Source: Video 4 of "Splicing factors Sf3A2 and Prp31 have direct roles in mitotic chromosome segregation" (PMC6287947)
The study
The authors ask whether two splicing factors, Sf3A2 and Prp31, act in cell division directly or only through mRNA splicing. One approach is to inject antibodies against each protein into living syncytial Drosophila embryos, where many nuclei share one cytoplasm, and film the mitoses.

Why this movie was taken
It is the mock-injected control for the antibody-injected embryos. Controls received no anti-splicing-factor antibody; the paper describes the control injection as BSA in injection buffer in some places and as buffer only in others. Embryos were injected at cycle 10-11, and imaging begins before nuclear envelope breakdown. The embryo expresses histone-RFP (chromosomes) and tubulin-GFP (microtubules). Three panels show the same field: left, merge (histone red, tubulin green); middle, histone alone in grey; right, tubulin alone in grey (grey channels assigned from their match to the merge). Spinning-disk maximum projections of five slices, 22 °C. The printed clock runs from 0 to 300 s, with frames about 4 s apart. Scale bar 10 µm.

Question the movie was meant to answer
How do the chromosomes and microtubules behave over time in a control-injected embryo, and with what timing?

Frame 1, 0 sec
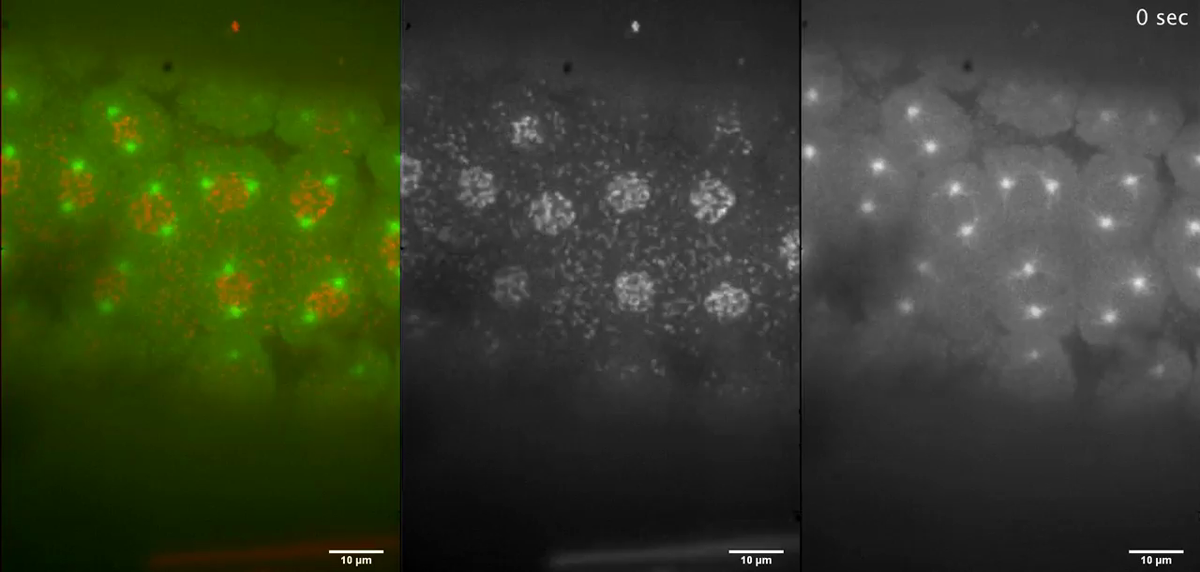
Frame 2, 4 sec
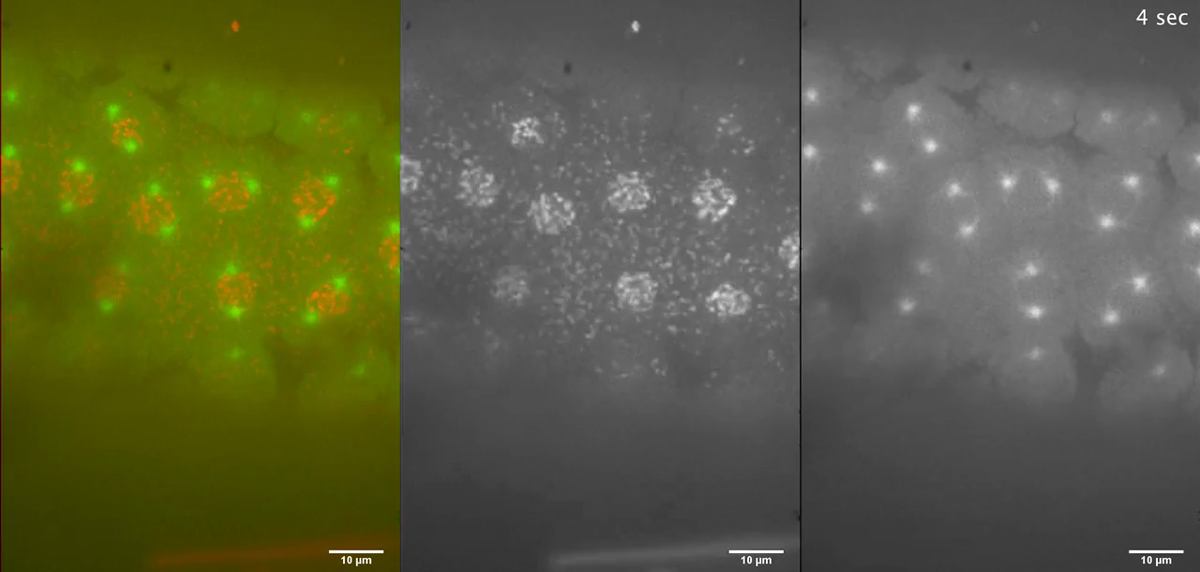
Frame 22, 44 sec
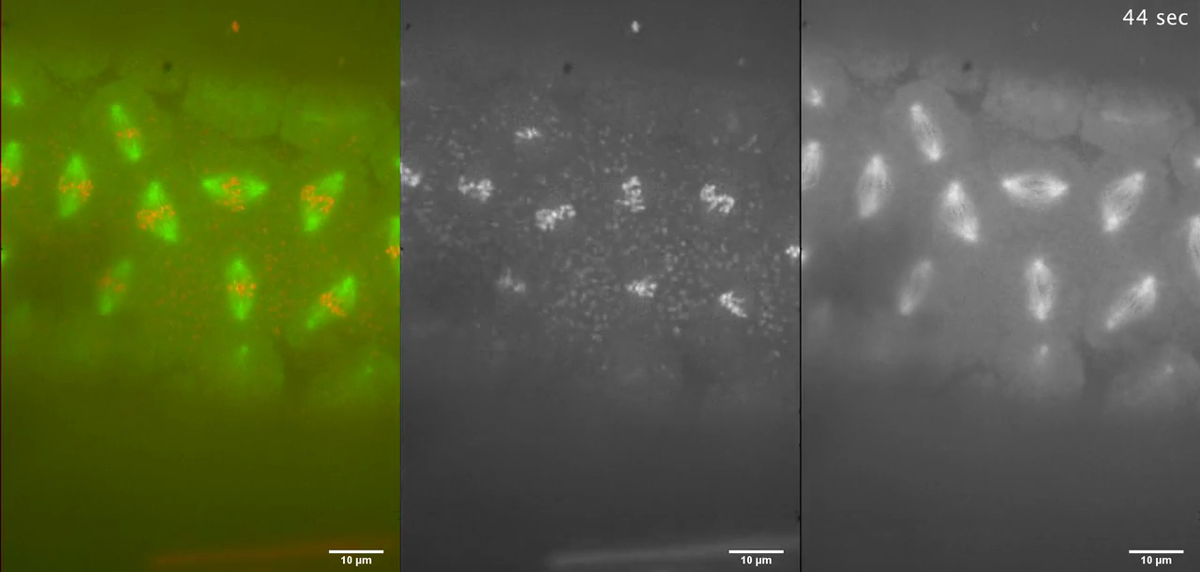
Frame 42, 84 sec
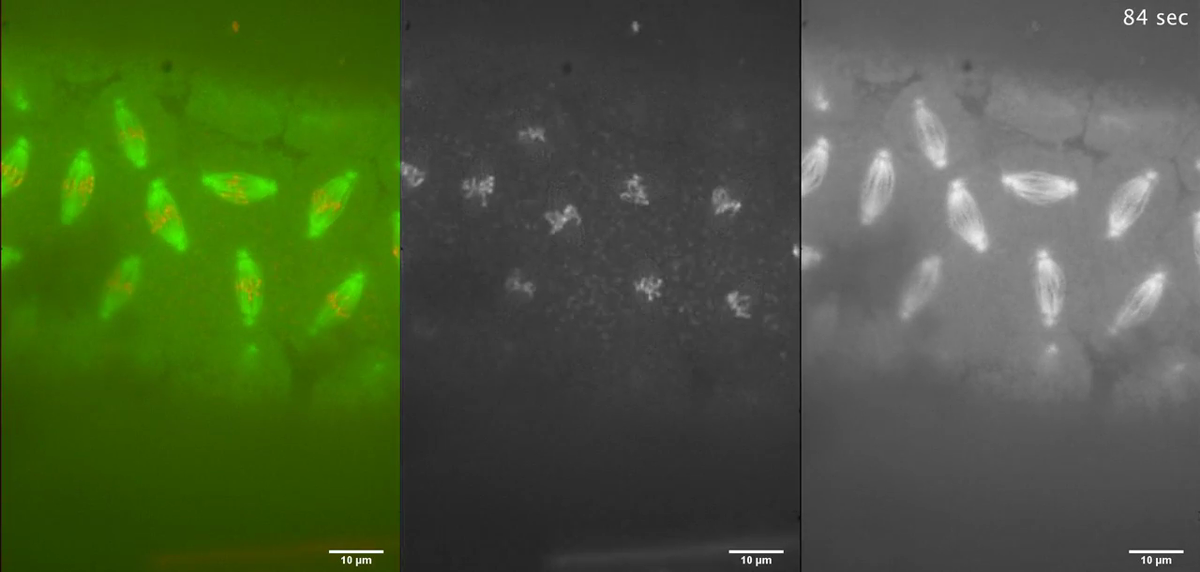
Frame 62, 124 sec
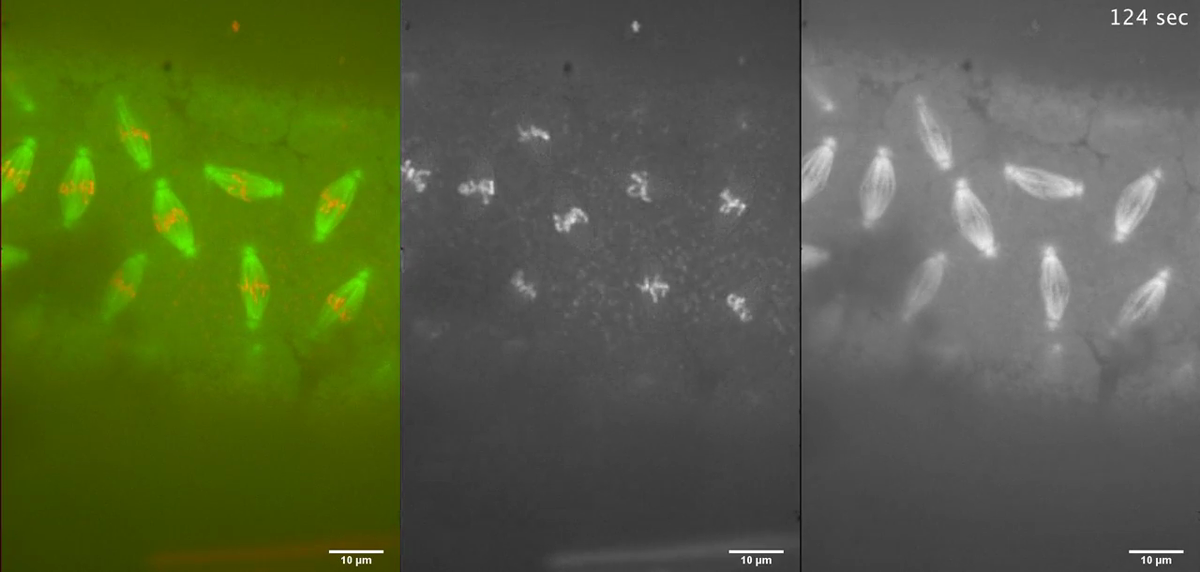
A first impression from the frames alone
The nucleus with a one-sided centrosome pair is also the one with off-axis chromosomes, a turning spindle and the longest-lasting chromatin thread. Seen: at 0-8 s both tubulin asters sit on one flank of this nucleus. Its chromosomes then form an off-axis column with an arm projecting to one side (about 36-84 s). Its sisters stay joined by a chromatin thread until about 244 s, and they keep teardrop tails to about 272-280 s, when most other nuclei are round. The notes report these events separately, but they appear to belong to one nucleus. Established: in cultured vertebrate cells, incomplete centrosome separation at nuclear envelope breakdown raises the rate of merotelic attachment and lagging chromosomes. Inference: spindle-entry geometry may leave a mild delay in arm clearance even in a control embryo with no checkpoint-scale failure. This is one nucleus, so chance is a serious alternative, and the vertical pair also has a late thread without such an obvious start.

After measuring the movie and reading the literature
One late chromatin thread, unrelated to centrosome position
In one control fly embryo, one of eight measured dividing nuclei clears its last chromatin strand later than the rest, but its slightly lopsided centrosomes do not explain this, because a more lopsided neighbour separates cleanly and the second-slowest nucleus has the best-aligned pair.

What speaks against the proposed link comes first. It needs nuclei with more one-sided centrosomes to clear their chromatin later. In the only control embryo available, two of eight measured nuclei contradict this directly: the most lopsided is clean, and the best aligned is second slowest. The other tests it needs, more control embryos, depth, and a kinetochore marker, cannot be run on these movies.

Each of the four events is nonetheless present. The focal nucleus starts with its centrosomes 141 degrees apart as seen from the nuclear centre (independently 141). That is lopsided rather than 'on one side', and the centrosomes are as far apart as in other nuclei (45 px against 40-48), so separation is complete. The neighbour to its left is at 127-132 degrees. Off-axis chromosomes are common: at 20 s four others of eight lie 4.7-10.7 px from the axis, the focal one 7.6. What stands out is that the focal nucleus is still 5.7 px off at 160 s, when the others are within 4. Its spindle turns 19 degrees; the lopsided neighbour's turns 16 the other way, and a coarser measure ranks that neighbour first.

At the end of division the focal pair clears last, 1 of 8. A thread is visible to about 250 s and teardrop tails to about 280 s; the tail measure peaks at 0.7 and 0.3 in its two sisters against 0.4 and 0.2 in the next pair. Intensity along the gap was less decisive and a dim pair scored as high.

The most lopsided nucleus is round by 248 s. The vertical pair, second slowest, began at 168 degrees. Over eight nuclei angle and tail length correlate at +0.18, the wrong sign for the idea. Off-axis distance at 160 s does rank with tail length (about +0.63, worked by hand, chosen after seeing the data), yet the second most off-axis nucleus has almost no tail.

A lopsided start is ordinary: 8 of 19 and 3 of 13 nuclei in two antibody-injected embryos are at or below 141 degrees. They then segregate abnormally, so the thread cannot be tested there.

The paper shows this nucleus in Figure 4A without comment. The nearest paper opened, a review, concerns poles that have not separated, which is not the case here. Work on fly chromatid stretching ties trailing chromatin to cohesion along arms.

Seen: one late-clearing pair. Inferred: a trailing arm, by normal variation. Untested: the cause.

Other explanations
1. Spindle-entry geometry causes merotely and a late arm (first reader). For: N1 is one-sided, off-axis and late. Against: B more one-sided and clean, V well aligned and late; N1's centrosomes are fully separated (45 px), so it is not the 'incomplete separation' of cultured cells; no lagging kinetochore can be identified. About 5%.
2. A plate still off-axis in late metaphase, or late turning, delays one arm. For: N1 alone is >4 px off-axis at 160 s and turns most, chiefly from 100 to 140 s; hand-worked rank correlation about +0.63, post hoc. Against: B turns 16 deg and clears early; D is second most off-axis at 160 s (3.9 px) with almost no tail; rotation vs tail only +0.36, p=0.38. About 10%.
3. Visibility: N1 lies bright and flat in the projection, so its thread is seen longest, while dim edge pairs (D, E, F) may hide theirs. For: D and F are faint. Against: the bright central pairs B and C are clean, and the teardrop shape does not need a faint thread. About 5% as the whole explanation; it does limit the ranking of dim pairs.
4. Injection or light damage: cannot be excluded in one BSA-injected embryo; nothing specific to N1 supports it. About 2%.

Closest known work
Nearest, PMC3509025 (opened; review): incomplete spindle-pole separation at NEB promotes merotelic attachment and lagging chromosomes in cultured cells. Same proposed chain; differs in that poles there are unseparated. It also states that syncytial Drosophila centrosomes always reach diametric positions before NEB.
PMC4188515 (opened): late-anaphase chromatid stretching in Drosophila from ectopic heterochromatin or cohesin along arms; long chromosomes without much displaced heterochromatin did not stretch significantly, and in wapl mutants stretch did not correlate with metaphase shape. Similar late trailing chromatin; different genotype and cause.
PMC9210305 (opened): control centrosome separation in syncytial embryos (4.4 +/- 0.7 um, cycle 13 late prophase); in the portion read, no angle or thread lifetime.
PMC7262599 and PMC3566930 (search openings only): prophase centrosome positioning in cultured cells; chromatid bridges in MOF-deficient embryos.
What is left as new: nothing established. No paper returned by my searches tests angle against thread lifetime in the same syncytial nucleus, and this movie does not show such a link.

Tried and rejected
Mid-gap intensity ratio for the thread: curved or off-line threads were missed and dim pairs gave noise; D scored as high or higher than N1 from 216 s on, which goes against N1 being unique but comes from a dim pair; G's track failed after about 264 s, so G was dropped. Ridge-continuity score: false positives in E and F at 276-288 s, misses V's visible late thread; support only. Tubulin-moment rotation: coarse, and gave B -17 against N1 +8 deg over 20-200 s, the opposite ranking to pole tracking; replaced by pole tracking. Sister distance: N1's sisters are no further apart than others (about 60-63 px). Spindle length: N1 77 px at 180 s, within 70-83. Videos 5-8 for thread lifetime: segregation fails or is grossly abnormal. Automatic angles in Videos 5 and 6 were not checked by hand.

